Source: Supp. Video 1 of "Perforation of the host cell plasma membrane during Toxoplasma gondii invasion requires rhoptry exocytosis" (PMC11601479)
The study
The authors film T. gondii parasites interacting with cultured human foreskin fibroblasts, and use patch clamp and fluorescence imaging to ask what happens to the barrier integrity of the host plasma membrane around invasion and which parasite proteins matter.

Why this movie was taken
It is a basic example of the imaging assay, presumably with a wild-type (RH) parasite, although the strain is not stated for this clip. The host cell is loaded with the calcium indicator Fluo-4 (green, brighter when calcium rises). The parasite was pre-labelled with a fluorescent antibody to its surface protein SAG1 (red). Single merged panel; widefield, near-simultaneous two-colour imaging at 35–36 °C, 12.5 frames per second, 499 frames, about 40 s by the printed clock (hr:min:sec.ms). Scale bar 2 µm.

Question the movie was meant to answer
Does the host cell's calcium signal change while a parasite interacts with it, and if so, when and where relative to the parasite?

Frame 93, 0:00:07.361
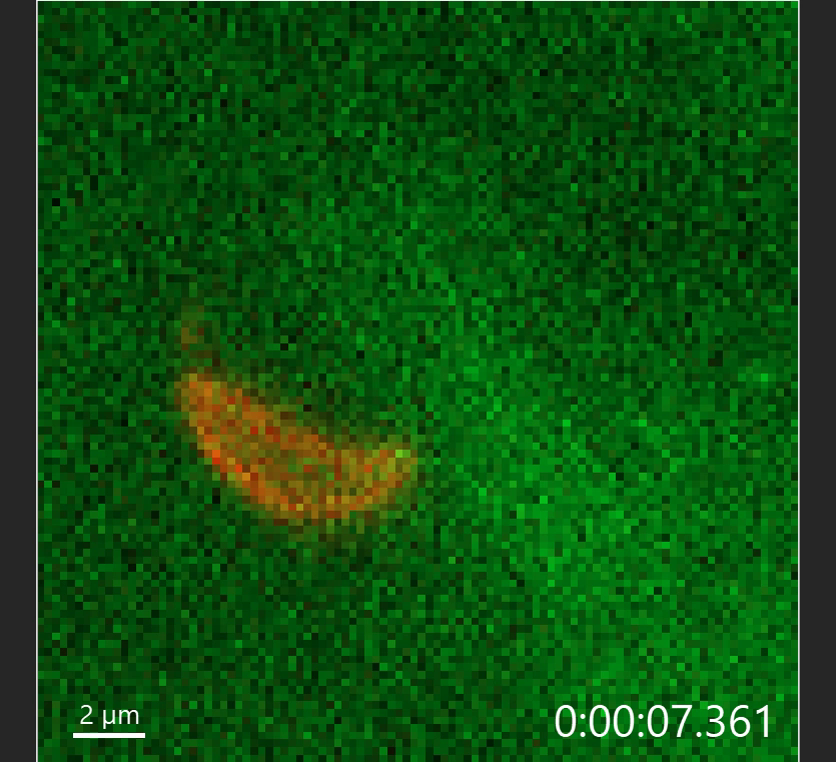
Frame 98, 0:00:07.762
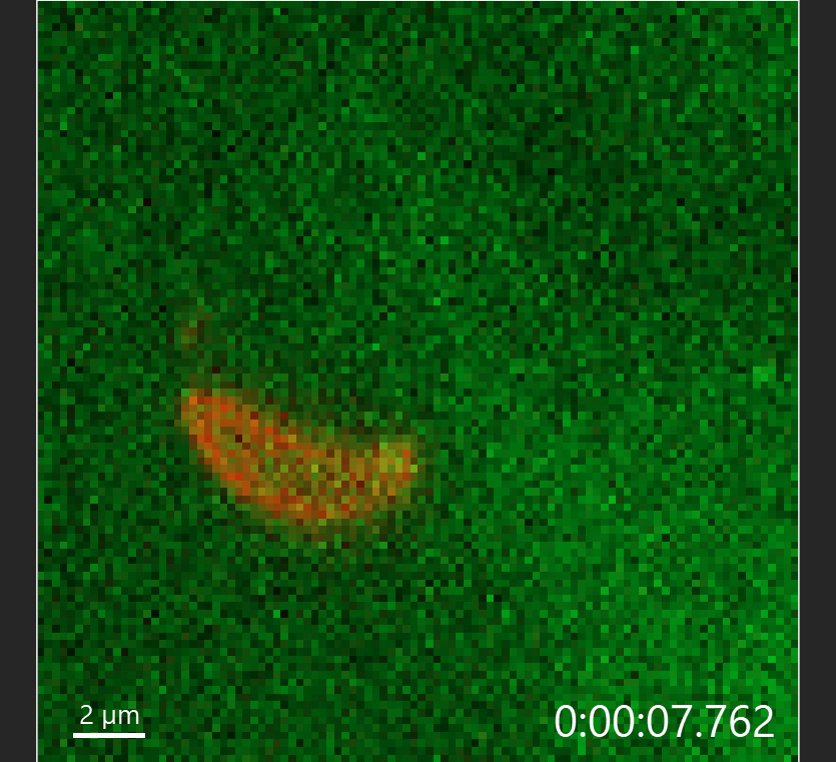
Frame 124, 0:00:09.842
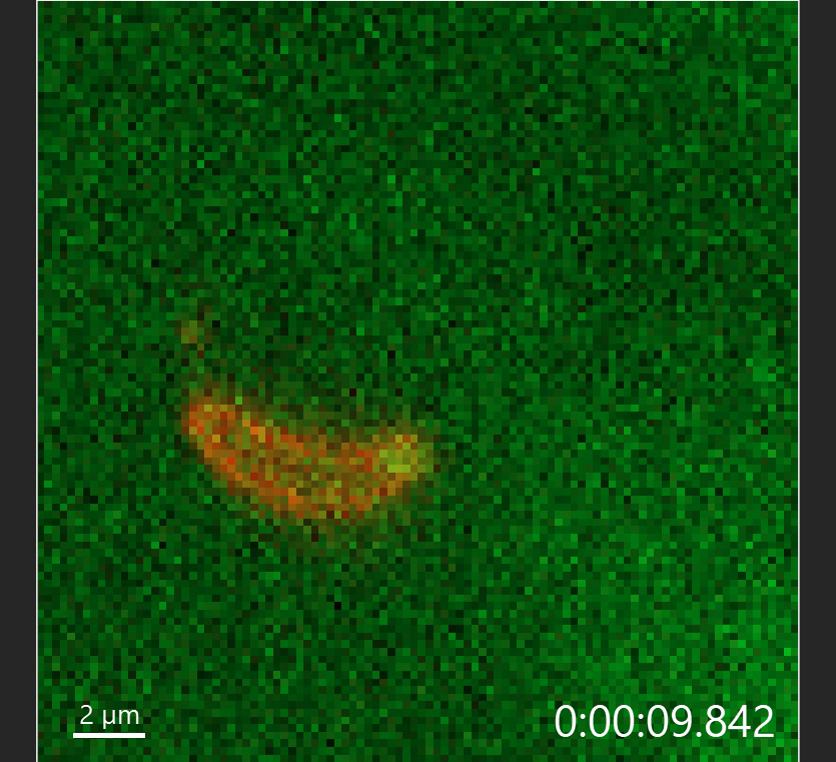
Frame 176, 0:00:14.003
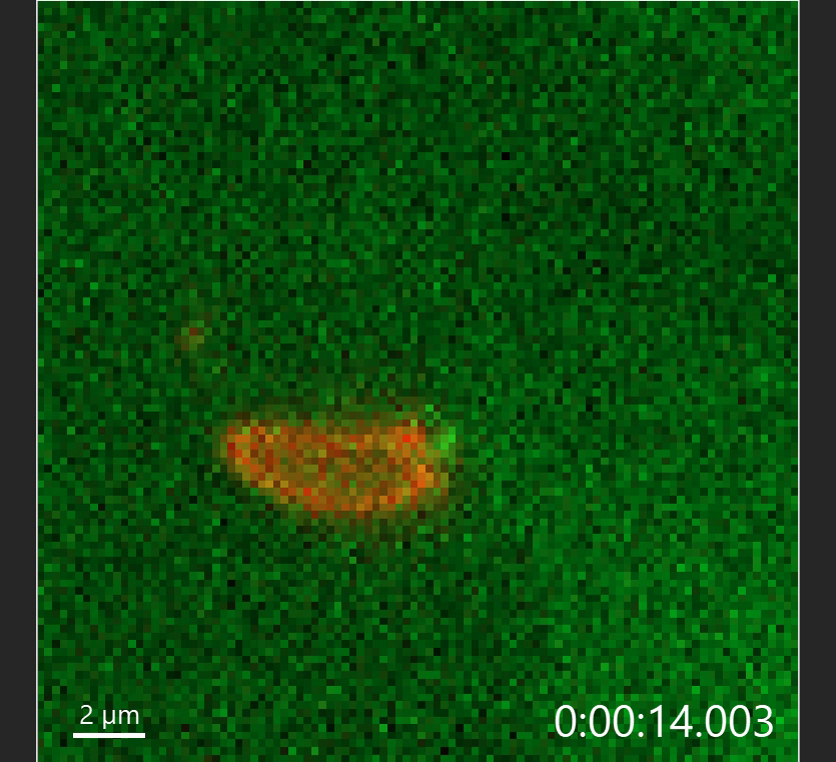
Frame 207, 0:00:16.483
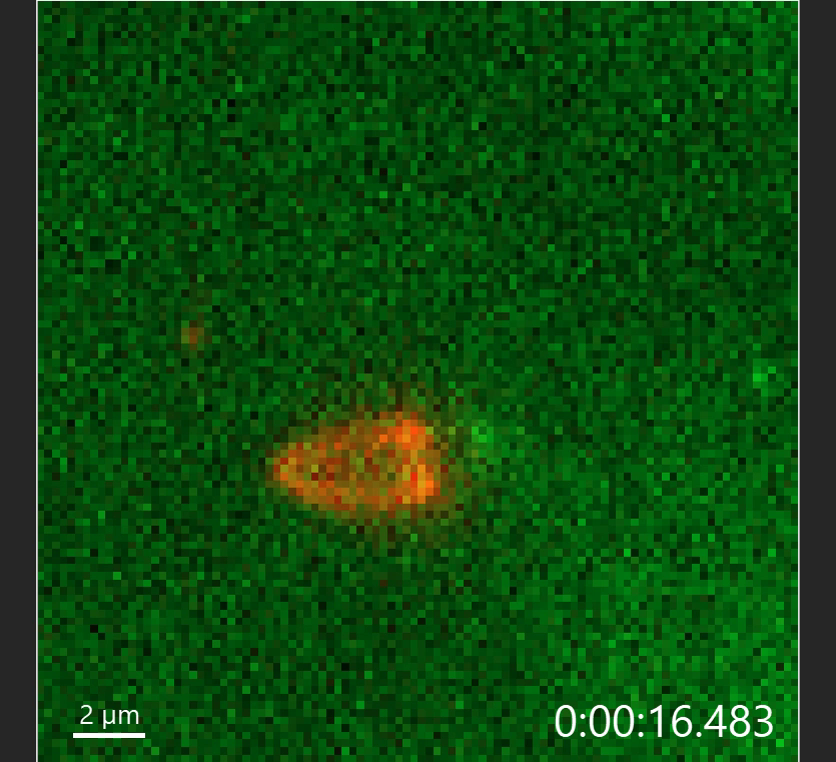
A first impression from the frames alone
A Fluo-4 spot appears at the parasite apex during the host calcium transient and travels in with the apex. Frames show a compact spot, about 1 µm wide, emerging at the tip within roughly 0.3 s of the host rise. It persists after the host signal has decayed and keeps a nearly constant 5-6 µm distance from the parasite rear while the SAG1 front edge stays put. A patch of host cytoplasm fixed at the contact site should not keep pace with the rear. Inference: host dye, or dye plus calcium, may have moved from host to parasite apex (into the tip, apical complex or an emptied secretory organelle) through the same brief breach that let calcium into the host. That would be transfer opposite to rhoptry secretion. Host cytoplasm capped on the apex or trapped in the nascent vacuole, or parasite dye taken up during loading, remain possible.

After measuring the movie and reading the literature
Host calcium dye dot at parasite's invading tip
As a Toxoplasma parasite briefly punctures a host cell, a small dot of calcium-dye light appears at the parasite's front tip and, in this movie, rides in with it, which the source paper itself shows and explains in the same way.

When Toxoplasma invades, the host cell is briefly breached at the parasite's tip and calcium flows in. The first reader saw a green dot at the tip around that moment and proposed that host dye had entered the parasite. That cause is untested here: there is no inert dye and no marker for the parasite membrane or organelles.

The dot is real. The host peaks at frame 93, 7.36 s. Tip contrast is 4-9 before, no brighter than the rest of the body, then 18 at frame 95 and 39 at frame 165. Simple fits show a slight tip signal before the transient, 16-20 at frames 84-88 against a sham maximum of 14.8, but 42-52 after it. The dot begins 0.6-0.9 µm inside the SAG1 outline, crosses it near frame 175 and ends 1.6-1.9 µm ahead. Over frames 145-265 it moves 3.5 µm, the rear 4.1 µm and the SAG1 front 1.1 µm. Co-movement is close, not perfect: slope 0.86, and the distance to the rear falls from 6.3 to about 5.7 µm. After frame 228 a rim of host signal overlaps it.

It repeats: 5 of 5 parasites that caused a transient show a dot, and 0 of 4 bystanders do. In 4 of 4 invaders it outlasts the host signal. It keeps brightening well after the host peak in 3 of 4, but in media-6 it peaks 0.3 s after it. It passes ahead of the SAG1 front clearly in the main movie and faintly in media-3; in the two Cal-520 movies it fades first. So travel with the apex rests on one clear case.

Dye transfer into an apical compartment is the best reading (about 60%, inferred). Host material capped on the tip (22%) and parasite-loaded dye reporting its own calcium (15%) remain open.

It is not new. This file is Supp. Video 3: Supp. Fig. 8 shows its frames and notes that the dot passes the moving junction. The Discussion proposes bidirectional transfer into 'likely the rhoptries'. The EMBO Reports version describes kymographs of this example and Fluo-4 diffusing into the parasite. Weiss et al. suggested the same for malaria merozoites in 2015, with a punctum in 112 of 248 invasions.

One weak lead remains: a dot in the one NdP1-depleted, non-invading parasite (contrast 4-5 to 13-21), with host glare and a pre-existing mid-body spot. I found no mention of it in the passages read.

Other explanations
1) Host cytoplasm or membrane capped on, or pinched at, the apex, or trapped in the nascent vacuole. For: widefield blur; after frame 228 the dot lies on a rim of host signal; in media-6 and media-7 it never gets ahead of the SAG1 front. Against: starts inside the outline in 4 of 4 invaders; in the main movie it travels with the rear; seen also in 1 non-invader. About 22%.
2) Parasite's own dye reporting a parasite calcium release at the apex, set off by secretion. For: parasite bodies have green signal and the NdP1-depleted parasite has a mid-body spot before its transient; the tip has slight pre-transient signal. Against: host was washed and de-esterified; 0 of 4 bystanders show a rise. Those bystanders were not secreting, so they do not fully exclude this. About 15%.
3) Bleed-through, noise or a fixed speck. Against: dot leaves the red outline; amplitude over 5 times the largest sham fit; speck static. About 1%.
4) Fixed host patch at the contact site. Against, main movie only: dot moved 3.5 µm, SAG1 front 1.1 µm. About 2%.

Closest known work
PMC11601479 (source, opened): same movie, same dot, same proposed transfer into the rhoptries. It has no intensity time course or rear-distance track in what I read.
PMC12549874 (EMBO Rep 2025 version, opened passages; figures not viewable): nearest. Legend of Fig. EV5 describes kymographs of dots, including the 7.36 s example, i.e. this movie; text says the dot develops after the transient, tracks the tip, and that 'Fluo-4 diffuses in the opposite direction through the perforation and into an interior compartment of the parasite, likely the rhoptries'.
PMC4344246 (Weiss 2015, opened passages): P. falciparum in Fluo-4 erythrocytes, apical punctum in 112/248 invasions, mean 11.3 s; already suggests Fluo-4 entering the rhoptry. Different parasite and host.
Left over: numbers for lag and decay, and the dot in one NdP1-depleted non-invader (weak).

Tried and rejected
First noise control was contaminated by the printed clock and scale bar; replaced by sham fits. Gaussian tracking in media-3 and media-6 started at wrong positions and failed, and the first media-6 box missed the apex and found nothing; redone on the apex. Gaussian fit to the static speck failed; replaced by a contrast peak. NdP1 whole-body search mixed the tip with the mid-body spot and a fixed speck; replaced by a tip-only search. My earlier statement that absence could not be tested was wrong: bystander parasites were available and tested. My earlier general wording that the dot brightens after host decay and travels with the tip is narrowed to the counts given.

